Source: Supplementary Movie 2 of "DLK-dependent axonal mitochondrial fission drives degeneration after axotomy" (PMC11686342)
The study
The authors cut single axons with a laser in cultured glutamatergic neurons made from human iPSCs (i3Neurons, WTC11 line), film what follows, and test which signals are involved in the response.

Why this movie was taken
It is the vehicle control (DMSO) of a calcium experiment; a companion movie uses the calcium chelator BAPTA. Neurons 10-14 days after induction, plated centrally so that axons grow outwards, were loaded with Fluo-4 AM, a calcium dye that brightens when calcium rises. It is a single panel in false colour; no colour key is given, but dark blue to purple is presumably low signal and pink to red higher. The printed clock runs from 00:00 to 08:15, labelled 'sec'; over 100 frames this fits min:sec at 5 s per frame, although the methods state every 2 s for 2 min for calcium imaging. The moment and site of the cut are not labelled. Scale bar 25 µm.

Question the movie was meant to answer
Does the calcium signal in axons change after laser axotomy under control conditions, and if so, when and where?

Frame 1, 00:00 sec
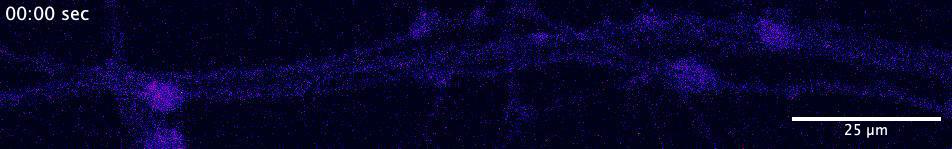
These human neurons' axons appear to be at rest, holding cytosolic calcium low before or around the time of injury. Several axons run together as a loose bundle, with thinner neurites branching off or crossing it. Rounded bodies about 5-7 µm wide sit along them, probably large axonal swellings, though small cell fragments or clumps lying on the bundle are possible.

From other work, resting neurons keep free calcium near 100 nM against a millimolar level outside. The intact membrane blocks entry while plasma membrane pumps, sodium-calcium exchange and ER uptake remove what leaks in. Cutting an axon breaks that barrier, so calcium can flood in through the open end, and depolarization can open voltage-gated channels further away. The experiment asks whether this happens here, how far the rise spreads and how quickly it is cleared, with calcium buffering left normal, unlike in BAPTA-loaded cells.

Fluo-4 is dim and fairly even along the shafts, with no hot spot or gradient pointing to an injury. The swellings are brighter, but Fluo-4 is a single-wavelength dye, so their greater thickness or dye content could explain this without higher calcium. The axons look continuous, including in the close-up, although individual fibres cannot be separated well enough to rule out a cut.

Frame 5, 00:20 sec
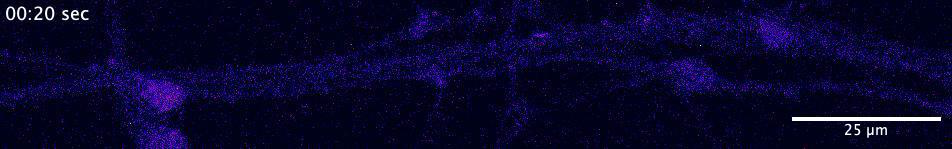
The axons hold their calcium at a steady low level through these 20 s, with entry and leak apparently balanced by pumping and buffering. Fluo-4 stays dim along the bundle, and the small changes in the rounded bodies and side branches are no larger than the noise from one frame to the next. No shaft brightens, no wave travels along the bundle, and no axon shows a gap or retracting end.

A breach large enough to admit calcium would probably brighten the dye near the cut within seconds, so these axons have most likely not yet been injured, although a cut outside the field cannot be excluded. The neurons also show no sustained burst of activity. Single action potentials could pass unnoticed, because their brief calcium transients can fall between images taken 5 s apart. This stretch therefore serves as a stable baseline against which a later rise can be judged.

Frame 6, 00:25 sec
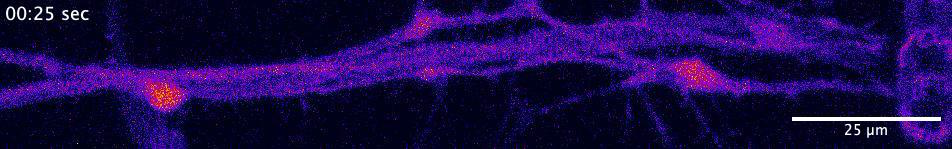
The axons have very probably just been cut, and calcium has risen along almost their whole visible length within one 5 s interval. Near one end of the field the bundle now stops or fades at a gap beside a bright-rimmed, box-like zone absent before, probably the laser damage site. Fluo-4 brightens along the shafts, about 150 µm back from it. The swellings are brightest, but they were before too: relative to rest, they rise three- to fivefold and most shafts about six- to sevenfold on the display scale.

Buffered calcium diffusing from an open end would need minutes to travel that far, and the signal shows no steady decline away from the cut. Injury current has therefore probably depolarized the axons and opened voltage-gated calcium channels along them, perhaps with help from internal stores; in other injured neurons these channels are needed for the broad rise (PMC11379402). Whether a fast wave swept through cannot be resolved at this interval.

The rise is real rather than a refocus: a round body beside the bundle hardly changes, and fine side branches were faintly present before. The smaller rise, about fourfold, in the stumps nearest the gap may reflect dye lost through leakage or bleaching.

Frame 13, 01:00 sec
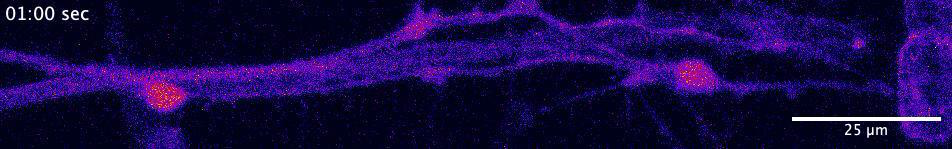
The axons are already clearing or losing the injury-evoked calcium signal, fastest near the wound, while at least one cut end forms a small bright tip. By 01:00 net Fluo-4 has fallen about 13% in the shaft farthest from the cut, a quarter in the middle of the bundle, and over a third in the lower axon between its swelling and the wound. A neighbouring uninjured body stays close to its starting brightness, so bleaching explains little. Pumps, sodium-calcium exchange and uptake into ER and mitochondria are probably removing calcium everywhere, with dye leaking from the open ends adding to the loss near the cut. No second wave appears.

At the upper bundle's severed end, Fluo-4 gathers into a spot about 1-2 µm wide, which moves some 2-2.5 µm back from the gap by 01:00. This suggests early retraction and formation of an end bulb. Local calcium may remain high there, but swelling or trapped dye could also brighten it. In other neurons, calcium-activated calpain cuts the submembrane cytoskeleton at such ends.

The lower axon still reaches close to the damage zone, so retraction is not uniform. The swelling nearer the cut loses its tapered end and becomes rounder, possibly from cytoskeletal loosening or osmotic swelling.

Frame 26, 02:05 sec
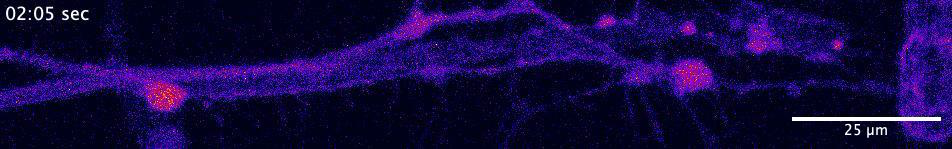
At least one cut axon is now beading while its bundle neighbours largely hold together. A thin upper axon, still continuous at 01:00, breaks up optically within 10-20 s, gathering into a round bead about 36 µm from the damage zone. By about 01:50 a second bead is compact some 14 µm further back. Both then stay almost in place, which suggests local pearling. A third bright spot behaves differently: between 01:00 and 01:30 it slides some 4 µm away from the wound beneath the existing upper swelling, which shrinks and merges with it into a two-lobed patch by 02:05.

Calcium-driven microtubule loss and calpain cleavage of the submembrane skeleton could let membrane tension or osmotic swelling pull shafts into beads. Calcium need not start this, though: in fluid-stressed cultured axons, swellings formed without a calcium rise but needed one to persist (PMC9494812). Greater thickness and pooled dye could explain their brightness, and thin connections may remain, so true fragmentation is unproven.

The end bulb continues back about 3.5 µm in 65 s, supporting active or elastic retraction. Net Fluo-4 falls about a fifth in the bundle's shafts but by half in the lower axon near the wound, without a second wave, so calcium clearance or dye loss is greatest beside the cut.

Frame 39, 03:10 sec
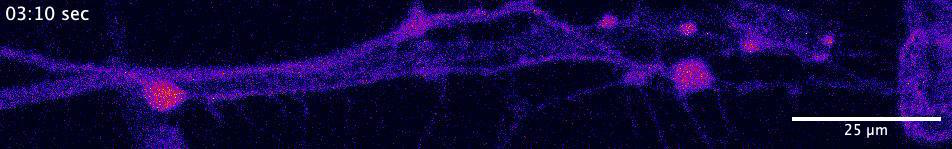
The cut axons are moving from rapid collapse into slower remodelling. About 25 µm back from the damage zone, the two-lobed patch condenses by about 02:25-02:50 into one compact bead with a fainter trailing shaft, its centre drifting about 1 µm away from the cut. Membrane tension is probably rounding up axoplasm where the cytoskeleton has weakened, while residual elastic or actomyosin pull draws it back. The two earlier beads stay in place, supporting local pearling.

The large swelling nearer the wound is also starting to separate from the small varicosity beside it. The Fluo-4-filled bridge between them loses nearly half its signal in these 65 s, while the varicosity itself hardly dims, so the bridge is probably thinning as axoplasm drains from it.

The end bulb retreats only about 1.7 µm, half its earlier rate, as if stored tension is running out or adhesion to neighbouring fibres is resisting it.

Fluo-4 keeps falling, though more slowly: 8-15% in shafts and large swellings and about 30% in the lower axon near the wound, which still persists. The neighbouring uninjured body barely dims, so calcium removal or dye loss, more than bleaching, continues without a second wave.

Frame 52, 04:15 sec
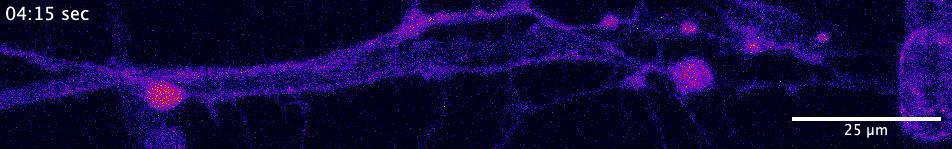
The injured axons have nearly stopped pulling back, while remodelling near the wound continues. The end bulb moves only about 1 µm further from the damage zone in 65 s, slower again than before, as expected if elastic tension is nearly spent or adhesion now balances the pull. The third bead no longer drifts away from the cut, and the two older beads hold their places, so the beads appear to have reached a temporary mechanical balance.

The bridge between the large swelling nearer the cut and its small neighbouring varicosity keeps emptying, losing about half of its remaining signal and leaving a dark window spanned by a thin arched strand. The varicosities thus seem to round up while staying joined by a narrow neck.

Fluo-4 dims by 6-8% in the shafts and the swelling nearer the cut, and by about 3% in the swelling far from the injury. Bleaching explains little of this, since the uninjured neighbour dims only about 1%. Calcium removal fits, but a leaky membrane losing dye, or water entry diluting it, would also fit near a wound. The lowest axon persists, and a thin fibre links the third bead toward the damage zone, so degeneration has not visibly spread through the bundle.

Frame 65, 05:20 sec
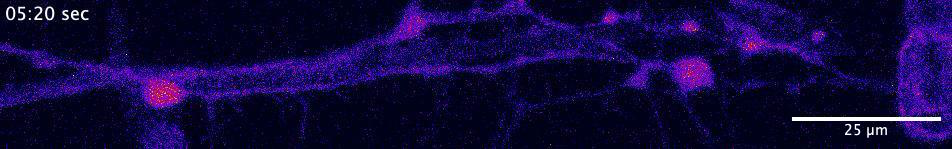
The cut axons are holding a near-stable injured shape, with little further retraction and no new calcium event. The end bulb shifts a little under 1 µm over these 65 s, while the three beads keep their places. This fits elastic tension being nearly spent against adhesion to neighbouring fibres, with no sign yet of regrowth or spreading fragmentation. The bridge beside the large swelling nearer the wound has now almost emptied, leaving the thin arched strand as the likely remaining link to the small varicosity.

Fluo-4 still falls by about 6-10% along the shafts and in the large swellings, against about 1% in the uninjured neighbour, so removal of calcium or loss of dye continues slowly. In the lower axon near the wound the signal is now close to its level before the injury, while the far shafts remain several times above theirs. A return to resting calcium cannot be claimed near the wound, because dye loss from the cut end would look the same.

A thin fibre still runs from the third bead toward the damage zone, so the bead is probably a varicosity along an axon rather than a detached fragment.

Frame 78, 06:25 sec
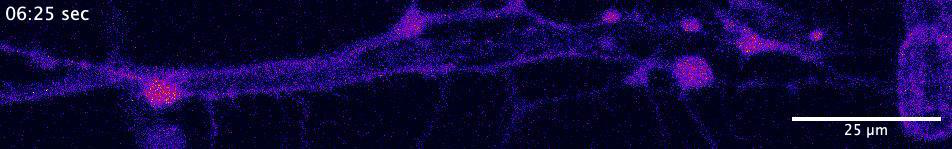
The injured axons hold their position near the wound, but two places are still active. The third bead, compact at 05:20, becomes broader and more triangular from about 05:50-06:10, tapering into the shaft on both its sides, and the Fluo-4 signal of that stretch rises by about a fifth while the rest of the axons dims. Axoplasm and dye are probably flowing into this softened, swollen segment, perhaps with a local calcium rise; the dye cannot separate the two. A neighbouring fibre closing in on it could add signal.

Far from the wound, more than 100 µm back, a fine side process on the shaft lengthens by about 3.5 µm within 50 s and thickens, while a second, fainter process sweeps over to meet it. Their movement suggests living, filopodium-like protrusions rather than debris, so this part of the axon still has a working cytoskeleton; whether the injury prompted them cannot be told.

The thin fibre from the third bead toward the damage zone remains traceable when several images are considered together. The end bulb shifts by at most about 0.3 µm, so retraction has practically stopped, with no outgrowth from the cut end. Fluo-4 falls only 4-8% along the shafts and large swellings, with no second wave.

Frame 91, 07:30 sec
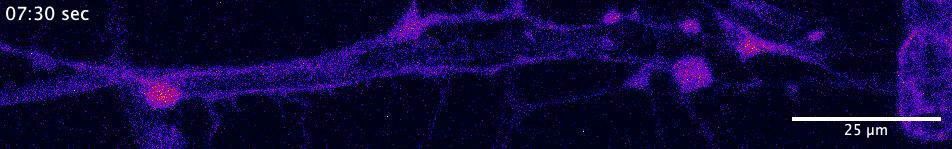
The cut axons stay in their near-stable injured state, with the calcium signal apparently near a new balance and no second wave over these 65 s. The end bulb and all three beads hold their places to within about a micrometre, so elastic recoil is probably spent. No growth cone or outgrowth has appeared at the cut end, which is unsurprising this soon after injury. The side process far from the wound stays extended, but bends and keeps changing shape.

Fluo-4 falls by only 1-3% along most shafts and in the far swelling, and by about 7% in the large swelling nearer the cut. The third bead does not dim. Continued calcium removal could explain the fall beside the wound, as could slow dye loss or dilution, so recovery to resting calcium remains unproven.

The thin fibre from the third bead can still be traced toward the damage zone, though its thinnest stretch is fading, so the bead remains best read as a varicosity on an axon with some continuity on its wound side. Degeneration has not visibly spread through the bundle.

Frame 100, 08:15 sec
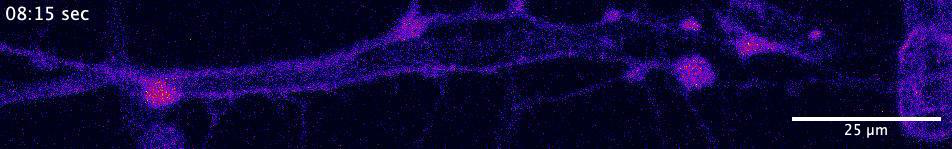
The cut axons end the recording in the same near-stable injured state, with no second calcium wave and no further structural failure over these 45 s. The end bulb and beads keep their places, and Fluo-4 in the shafts drifts down by only a few per cent. The small varicosity beside the large swelling nearer the wound remains joined to it by a narrow strand. The fibre beyond the third bead is still traceable, but its thinnest stretch is very faint, so full continuity to the wound cannot be proven.

Across this control movie, calcium rose along the axons within one 5 s interval of the probable cut. The signal then declined throughout, quickly near the wound and slowly far from it, while retraction and beading slowed and stopped. At the end the lower axon beside the wound is about as dim as before the injury, but the far shafts are still roughly threefold brighter. In transected Aplysia axons, calcium recovers from the intact end toward the cut (PMC8706492); the opposite order here hints that leakage of dye, not recovery, dims the wounded stretch. Early calcium entry probably contributed to the damage, but timing alone cannot prove it. Full calcium recovery, membrane sealing and regrowth at the cut end are not shown within these eight minutes.

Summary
An intact axon holds cytosolic calcium low by keeping its membrane closed and pumping out what leaks in. These human axons did so until 00:20, with dim, steady Fluo-4. By 00:25 the bundle had very probably been cut at the damage zone. Fluo-4 rose along about 150 µm of axon within one 5 s interval, too far for diffusion from the open end, so depolarization and voltage-gated entry probably contributed. The signal then declined without a second wave, as pumps, exchangers and organelles probably cleared calcium. An uninjured body beside the bundle lost only about 8% by the end, so bleaching is minor; dye loss near the cut remains possible.

Structural damage followed. One end bulb retracted about 7 µm between 01:00 and 08:15, mostly before 03:10. A thin axon beaded from about 01:10, and an existing swelling collapsed into a third bead between 01:00 and 02:50. From about 02:20 to 05:00 the bridge beside the large swelling nearer the wound emptied to a thin strand. Calpain and microtubule loss probably weaken such shafts, but neither was imaged. After 04:15 most positions were stable, though the third bead broadened near 06:00 and fine side processes far from the wound kept moving. No regrowth appeared at the cut end.

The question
Yes: the axonal calcium signal changes, rising between 00:20 and 00:25 along nearly the whole visible bundle. Most shafts rise about six- to sevenfold on the display scale; the swellings are brightest but rise less in proportion, and the stumps nearest the gap rise about fourfold. The fall afterwards depends on place: the lower axon beside the wound loses half its signal within about a minute and ends near its pre-injury level, while far shafts lose about half in eight minutes and end roughly threefold above rest.

The movie answers clearly that a rapid, widespread rise occurs in the injured axons. The unmarked cut and 5 s sampling hide its onset and speed, a single-wavelength dye hides its true size, and dye loss obscures recovery near the wound. Bead brightness partly reflects thickness. Key frames are 00:00-00:20 (baseline), 00:25 (rise), and 01:00, 03:10 and 08:15 (decline). In the companion BAPTA movie the rise starts beside the cut, is smaller, and creeps back over some 85 µm in about three minutes, so chelation probably removes the fast, axon-wide phase. The stretch next to that wound still thinned and broke up. With one movie per condition and different axons, calcium's share of the damage stays open.

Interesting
1. The rise is selective. The far swelling brightens more than threefold, while the body just beside it changes by less than a tenth and a crossing neurite shows at most a slight, brief rise. Calcium seems to rise only in injured axons, without spreading to neighbours. Fairly sure, because the steady neighbour also argues against a focus shift. Test: a ratiometric indicator with a membrane marker.

2. The axons fail unevenly: one beads, one retracts, and others hold. Adhesion, calibre or how completely each was cut could decide this. Sure of the difference, unsure of the cause. Test: sparse labelling of single axons, with microtubule and spectrin reporters and calpain inhibition.

3. Fine side processes appear along the far shaft after the cut. One lengthens about 3.5 µm between 05:15 and 06:05, and another sweeps sideways, so they are probably living filopodia rather than branches drifting into focus. Moderately sure they move; unsure that injury or calcium causes it, since they would be too dim to see before. Test: a membrane and actin reporter in z-stacks, with BAPTA and mock-laser controls.

